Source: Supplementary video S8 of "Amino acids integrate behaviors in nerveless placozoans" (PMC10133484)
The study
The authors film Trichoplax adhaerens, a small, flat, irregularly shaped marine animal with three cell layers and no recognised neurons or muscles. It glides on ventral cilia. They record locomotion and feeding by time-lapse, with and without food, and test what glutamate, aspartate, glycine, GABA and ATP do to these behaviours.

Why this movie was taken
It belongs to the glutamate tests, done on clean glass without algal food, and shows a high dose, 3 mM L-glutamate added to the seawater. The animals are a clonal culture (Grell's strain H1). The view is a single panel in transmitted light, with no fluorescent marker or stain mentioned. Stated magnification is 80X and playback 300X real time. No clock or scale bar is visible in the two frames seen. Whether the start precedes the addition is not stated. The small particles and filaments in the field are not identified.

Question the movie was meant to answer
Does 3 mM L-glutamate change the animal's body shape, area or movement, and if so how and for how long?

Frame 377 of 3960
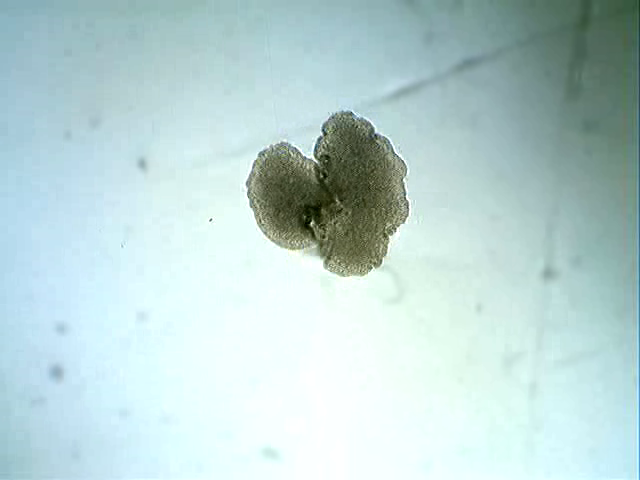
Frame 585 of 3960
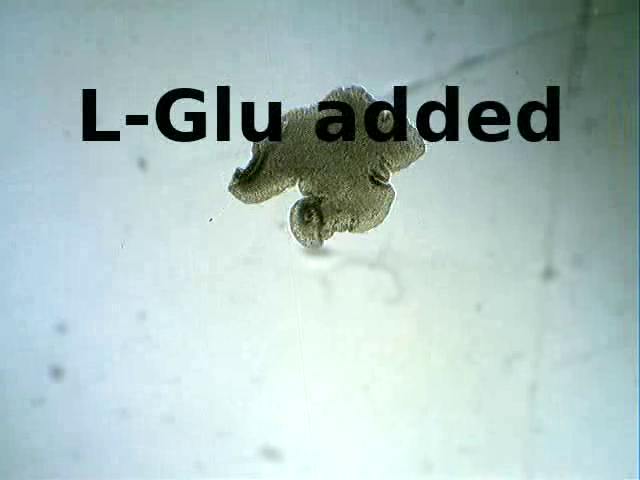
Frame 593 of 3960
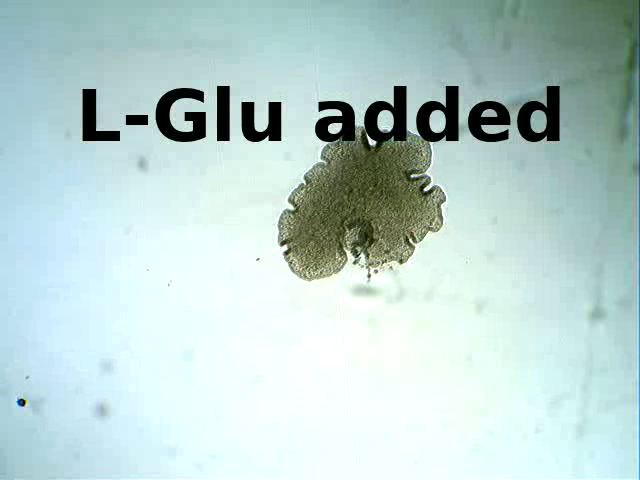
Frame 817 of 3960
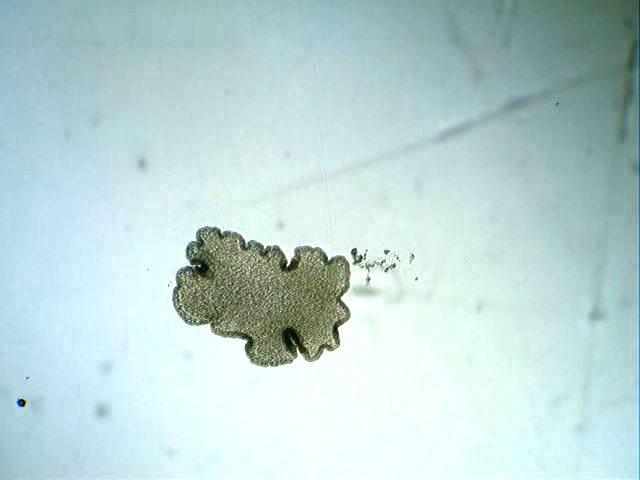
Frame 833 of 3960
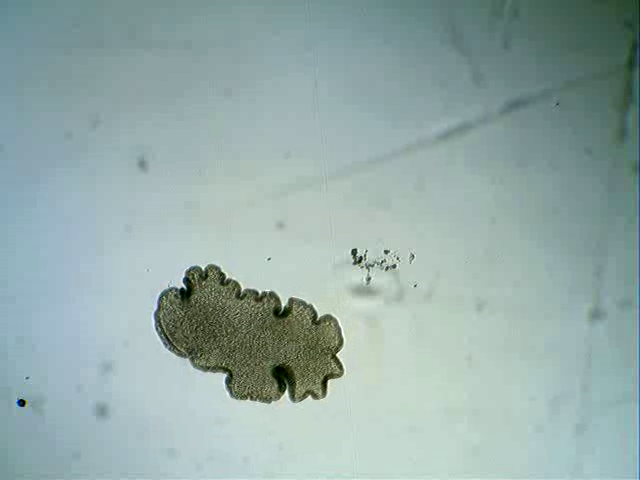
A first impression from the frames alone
Rim changes from mostly smooth to notched all round within minutes of the caption, and stays notched. At frame 573 the outer rim of the plate is a long smooth curve. By 585 one side is scalloped, and by 593 and 652 dark narrow notches cut the margin on nearly all sides. Every later sheet through 2769 with enough rim in view shows notches, while total area hardly falls. The notes look for whole-body contraction and conclude that the break hides any early response, but a sustained change confined to the rim could be that response. Inference: glutamate may raise tone in marginal epithelium, shortening or buckling the edge while the interior stays flat and ciliary gliding continues. Against this, the rim was partly scalloped at baseline (377, 417), the dish moved at the break, and the exact time of addition is unknown.

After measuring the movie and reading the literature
High glutamate film: one animal's rim becomes pleated
In the only film at this dose, showing one animal, the mostly smooth edge of a Trichoplax is pleated nearly all round after glutamate is added and stays so until the animal crumples, but the onset was not filmed and no control shows that glutamate is the cause.

Cause cannot be decided here: there is one animal in one 3 mM movie, no vehicle addition, and the onset falls in a cut. What follows is what that one animal (1 of 1) shows.

Trichoplax is a flat plate whose edge normally ruffles. The first reader saw the edge become notched all round when glutamate was added and proposed that the margin tightens. The change is partly as described; the tightening is not supported.

Before the caption the animal is opening from a folded clump. Shallow notches come and go and grow commoner from about frame 500. Notches or dark folds took up 6%, 11% and 23% of the rim in three baseline windows, then 33%, 45% and 50% after the caption, over 10-11 of 12 sectors. About 50% persists in sampled frames to 2250-2500. Rim marks are fleeting before; afterwards some pleats keep their place for tens to about a hundred frames, mainly when the animal is still. Finally the body crumples.

Some measurements go the other way. Outline roughness rose from 1.07 to 1.12 and then returned to 1.07; open concavities fell back from 6 to 2-4, against 3 before; the dark share of the rim band was lower just after the caption than just before. The lasting change is in dark folds and their spread, and exposure jumps at cuts. The baseline body also hid part of its rim.

The last kept frame in the old dish position is lobed; the next, after the dish moved, is already pleated. Outline length was 626 px before and 639 px just after, then 581-609 px, so shortening is not shown and tension was not measured.

One animal at 0.1 mM, also disturbed at addition, had no lasting pleats. An undrugged animal feeding on cyanobacteria did show a dark serrated rim on one side, by eye, so pleating may be an ordinary feeding posture held too long. The other two movies are too coarse.

The paper reports expansion without contraction, then lumps and death, but not the pleated rim in the passages, Figure 4 and supplement text examined. The nearest opened relative is SIFGamide, which gives ventral furrows and, at higher doses, detachment and folding.

I put about 50% on glutamate at this dose as the main cause. Continued unfolding (25%), handling (10%), solution pH (10%; salt form not stated) and artefact (5%) remain. The deciding test is a vehicle addition beside neutralised L- and D-glutamate at 3 mM, filmed without a break.

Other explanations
(a) Continued unfolding after transfer, about 25%. For: the animal opens from a dark clump, area rises from about 8k to 18k px before the caption, and notch coverage rises from about frame 500; opening exposes rim hidden before. Against: dark folds increase for hundreds of frames more, and the open Video 7 animal has no lasting pleats. (b) Handling or flow, about 10%. For: the dish moves and debris appears at 582-589. Against: duration; Video 7 was also disturbed. No vehicle control. (c) pH or solution composition, about 10%. For: salt form and stock pH are not stated; 3 mM free acid could exceed seawater buffering (established chemistry). Against: the paper saw no such adverse effect with 3 mM D-Glu or D-/L-Asp in 24 h. (d) Focus, exposure or segmentation artefact, about 5%: exposure jumps at cuts could inflate dark folds, but notches are visible by eye and two segmenters agree. Not exclusive of the main account: an ordinary feeding-type rim held too long; Video 2 shows one-sided dark serration during feeding (by eye).

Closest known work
Nearest opened for this experiment: PMC10133484 (source), same movie; reports expansion without contraction and late folding; leaves the pleated rim undescribed. Nearest opened for the form: PMC5612019 (keyword passages): Trichoplax normally 'ruffled their edges'; SIFGamide at 500 nM gave shallow furrows in the ventral surface and at higher doses partial detachment, folding and writhing. Same: a bath-applied signal molecule, furrows, then detachment and folding. Differs: peptide, ventral furrows, dose series, no glutamate. What is left as new: the rim distribution and persistence of pleats in one animal at 3 mM L-Glu, before crumpling. PMC12226733 (keyword passages): a placozoan epsilon receptor insensitive to glutamate; receptor expression in lipophils and peptidergic cells; no shape data. PMC9545775 opened, no match. PMC4558020 and PMC6827283 seen only as abstract openings, not opened.

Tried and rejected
First segmentation picked the dark corner before the caption, discarded. A full-movie run printed nothing, most likely the time limit; rerun in part. Two Video 7 segmentations discarded: inside pale animals, and corner; a check follows the true edge. Edge shortening tested by outline length: not found just after the caption, mixed later. Outline roughness tested as a lasting marker: it returned to the last baseline value. Real-time conversion not attempted; frame rate and cuts unknown. Video 2's serrated rim was not measured and, with the call limit reached, could not be added.

